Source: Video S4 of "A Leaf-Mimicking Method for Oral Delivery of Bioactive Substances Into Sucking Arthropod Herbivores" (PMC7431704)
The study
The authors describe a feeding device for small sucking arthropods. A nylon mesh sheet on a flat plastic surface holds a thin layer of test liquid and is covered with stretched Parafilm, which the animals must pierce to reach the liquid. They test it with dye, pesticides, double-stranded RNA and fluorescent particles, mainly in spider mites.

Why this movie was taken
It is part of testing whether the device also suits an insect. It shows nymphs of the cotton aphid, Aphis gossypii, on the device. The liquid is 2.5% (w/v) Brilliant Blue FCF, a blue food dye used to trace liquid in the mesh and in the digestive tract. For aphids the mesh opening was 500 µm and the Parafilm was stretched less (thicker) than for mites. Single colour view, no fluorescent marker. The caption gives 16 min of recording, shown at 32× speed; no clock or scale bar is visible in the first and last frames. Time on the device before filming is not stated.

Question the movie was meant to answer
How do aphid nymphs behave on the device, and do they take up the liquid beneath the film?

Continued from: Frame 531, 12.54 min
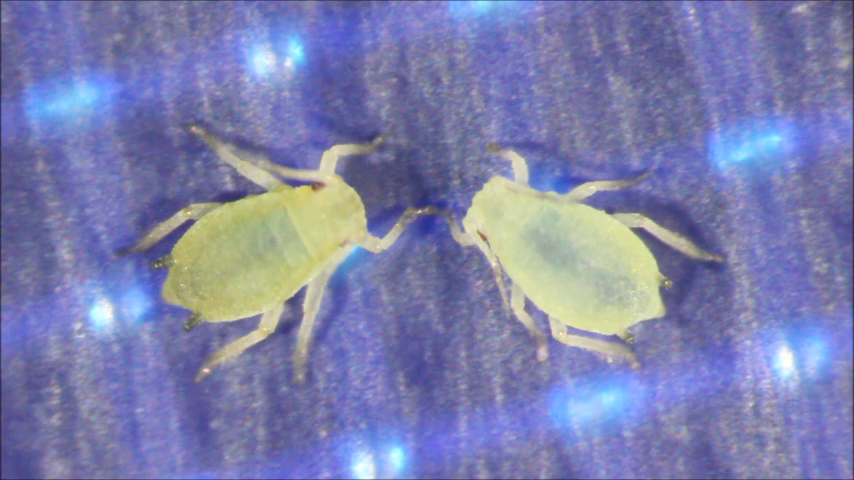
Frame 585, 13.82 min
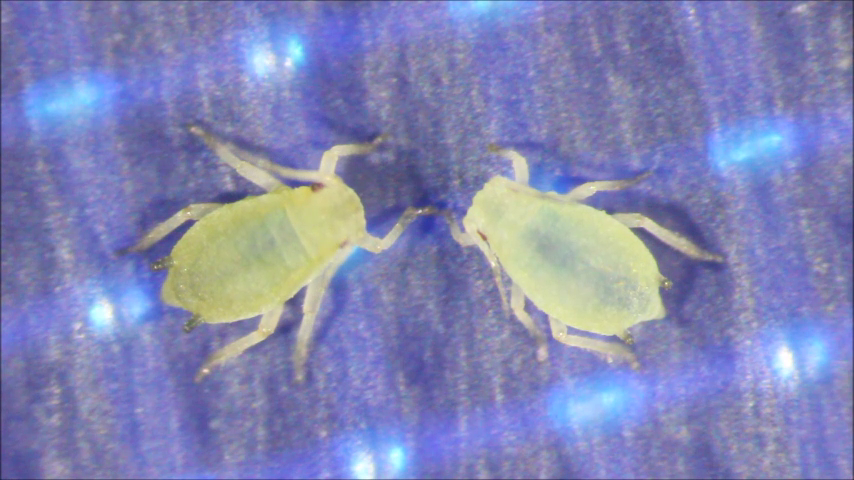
The first nymph begins to twitch an antenna while otherwise staying settled. The antenna beside its middle leg parts briefly from the leg at about 13.1, 13.25, 13.5 and 13.8 min, most widely at 13.25 min, and lies back each time within seconds. The eye on that side darkens with the largest twitch, so the head may roll slightly, but every foot stays planted. These are far smaller than the startle swings and lead to no searching; they suit a nymph sensing its surroundings while probing or resting.

The first nymph's head has kept within about 2% of a body length of one spot for about seven and a half minutes, and its neighbour's feet have not moved for about six. In other work on Aphis fabae on bean, roughly two in five probes lasted under three minutes (PMC7005137), so stays this long would suit sustained probing better than a quick test of the film. The hidden beak still leaves long rest possible.

Neither gut shows steady darkening or movement of dye toward the hind end, and no honeydew droplet appears. Slow sipping could be balanced by mixing in an already tinted gut, so fresh uptake remains neither shown nor excluded.

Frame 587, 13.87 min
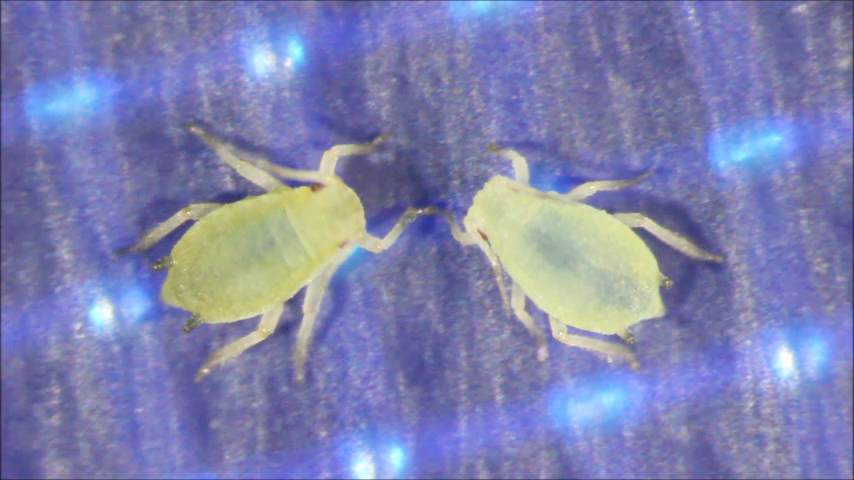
Neither nymph visibly changes its behaviour in these three seconds. Heads stay low, antennae stay folded back and every foot holds its place, including the front feet that almost touch, so the long stay continues through either probing or rest.

The neighbour's front and rear dye-like patches keep their positions and extent. They look slightly crisper, but the film's texture changes too, so this is probably the image rather than the gut. No distinct streak of dye can be followed through the head and thorax toward the front patch. That absence says little about swallowing, because the foregut is a very narrow tube and a thin thread of dyed liquid inside it could be too faint to see through the overlying tissue. Dye would show more readily where it collects in the wider midgut, which is probably where the front patch lies, and that patch gains nothing here.

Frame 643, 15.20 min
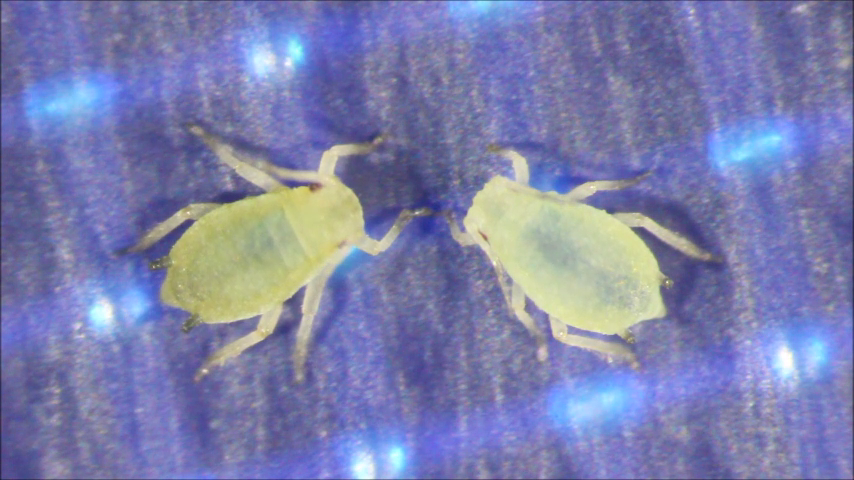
Both nymphs keep their long stay for another minute and a third, with heads low and feet planted, but both make small antennal movements. The first nymph's antenna beside its middle leg parts from the leg at about 13.9 min, 14.1 to 14.2 min and several times between 14.5 and 14.85 min, lying back in between and by the end. Its neighbour, whose feet have not moved for more than seven minutes, draws one antenna slightly closer to its body at about 14.9 min as its head shifts by a trace. Neither swings its antennae forward, as both did when another aphid passed, and neither moves a foot. These movements would suit nymphs still sensing their surroundings while settled, through either probing or rest.

The first nymph's tint looks a little clearer at some moments, but it fades and returns rather than building, and the neighbour's patches keep their places. With no honeydew visible either, the movie still shows a long, settled stay more clearly than fresh uptake.

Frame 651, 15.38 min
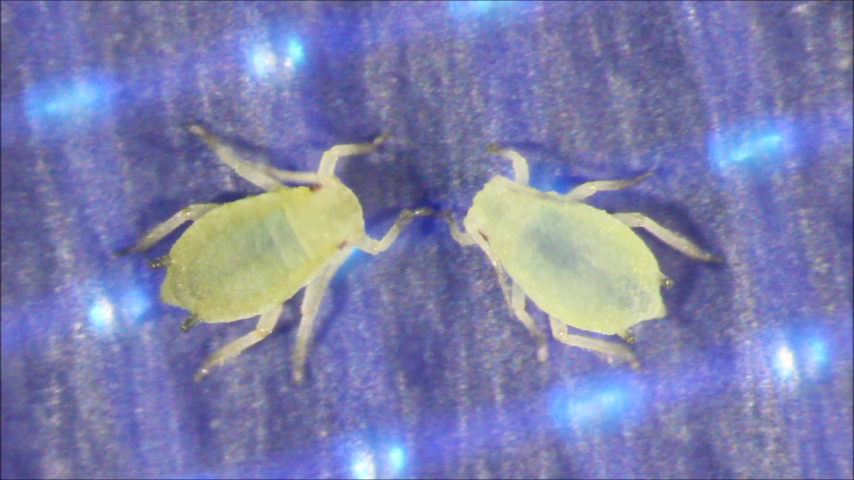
Neither nymph visibly changes its behaviour over these 11 seconds: heads stay low, antennae folded back and every foot planted, including the front feet that almost touch. The first nymph's antenna beside its middle leg makes no further clear shift, so its earlier twitches do not build into searching.

The neighbour's front dye-like patch looks slightly more compact at the end, but the change is within the earlier flicker and its rear patch stays in place. The contrast between the nymphs persists, with the neighbour more strongly tinted although both have held similar postures for minutes. Settling alone therefore does not reveal how much either has swallowed. The neighbour may have taken in more dye before filming, or the first nymph's more strongly yellow body may mask its gut. Fresh uptake remains unshown.

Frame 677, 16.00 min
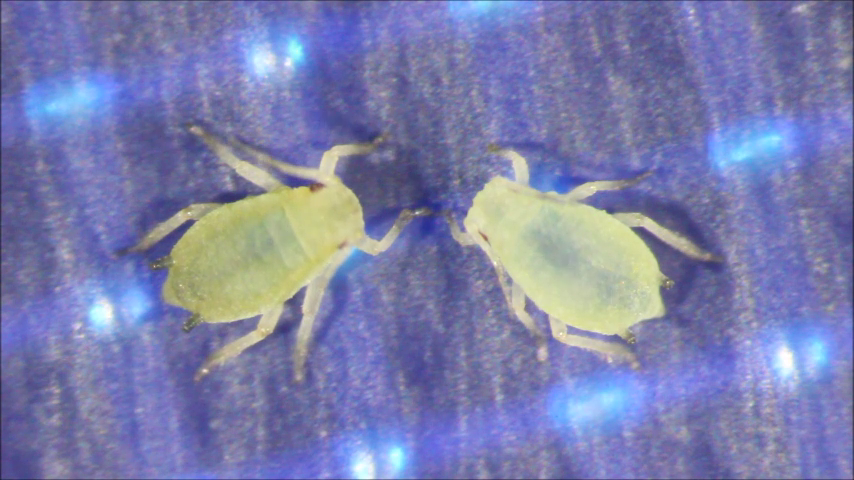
The first nymph twitches an antenna once more while its head and feet stay in place. The antenna beside its middle leg lies nearly along that leg until about 15.8 min, parts from it at 15.86 min, and is nearly back against it by 15.95 min. This continues the small, self-ending twitches seen since 13 min. The nymph is probably still sensing touch or odour while settled, and nothing suggests that it is ending a probe.

The neighbour stays still, and neither nymph's dye-like tint builds up or moves toward the hind end. By the end of the movie, the first nymph has kept its spot for over nine and a half minutes and its neighbour for more than eight since its last re-placed foot. Both tolerate the film and return to a probing-like posture after disturbance. The tint fits dye swallowed before filming, but with beaks hidden and no steady gain, the movie does not demonstrate uptake while it was recorded.

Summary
An aphid feeds on this device by piercing the film with its stylets and drawing liquid up with the cibarial pump, so dye should collect in its midgut. From 0 min two cotton aphid nymphs stand with heads low, antennae folded back and a dye-like tint already in the abdomen. The first draws in one hind leg (0.33 to 0.38 min), then the other (3.60 to 3.64 min), while its head stays put. Between 6.01 and 6.34 min it swings its antennae, stretches and kicks, then resettles. A third aphid walks through between 7.24 and 7.38 min. Its neighbour answers with raised antennae and a kick, and re-places its last foot at 7.76 min; the first nymph only swings one antenna forward and folds it back within seconds. Both then stay put to 16 min, apart from slight body shifts, the first nymph's hind-foot step at 12.07 min and small antennal twitches, mostly after 13 min. Neither tint rises steadily or moves toward the hind end, and no honeydew appears.

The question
The movie answers this partly. It shows behaviour clearly: nymphs tolerate the film, stay for minutes in a posture compatible with probing, and resettle after disturbance (7.29, 10.98 and 16.00 min). It does not show piercing or swallowing, because the bodies hide the beaks. The central abdominal tint, stronger in the neighbour, fits dye swallowed before filming (0.00 min), since the thinner flanks stay clear. Natural gut contents could contribute, however, and no undyed aphid is shown. Between 0.00 and 16.00 min the tint, compared with each nymph's own flanks, stays within about 2%. In the companion mite movie, with weaker dye, the dye-tinted share of the mites' bodies rises from about 1% to 17% in its first 16 min, so swallowing can become visible on this device, though animals and lighting differ. Uptake by the nymphs is plausible, but intake during recording is neither shown nor excluded.

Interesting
First, both nymphs resettle with their heads within about 2% of a body length of the same spot. They may keep their stylets inserted through a startle or quickly re-probe. The resettling is clear, but the stylet state is a guess. Electrical penetration graph recording, or filming the stylets through the liquid from below, would tell.

Second, the nymphs tolerate front feet that almost touch, yet both raise antennae within three seconds of a walking aphid passing, and the nearer one also kicks. Moving contact may matter more than closeness, with odour or a jolt through the film as alternatives. I am fairly sure the newcomer triggered both responses, less sure by which sense, and unsure what set off the first nymph's earlier startle. Touching antennae or legs with a clean hair, against odour alone or a tapped film, would test it.

Third, the neighbour's tint forms front and rear patches that stay in place, perhaps two stretches of gut holding dye. Confidence is low, because its tissue could mask parts of one continuous gut. Dissecting guts after timed exposure to dyed or clear liquid, and measuring dye per nymph, would test this.

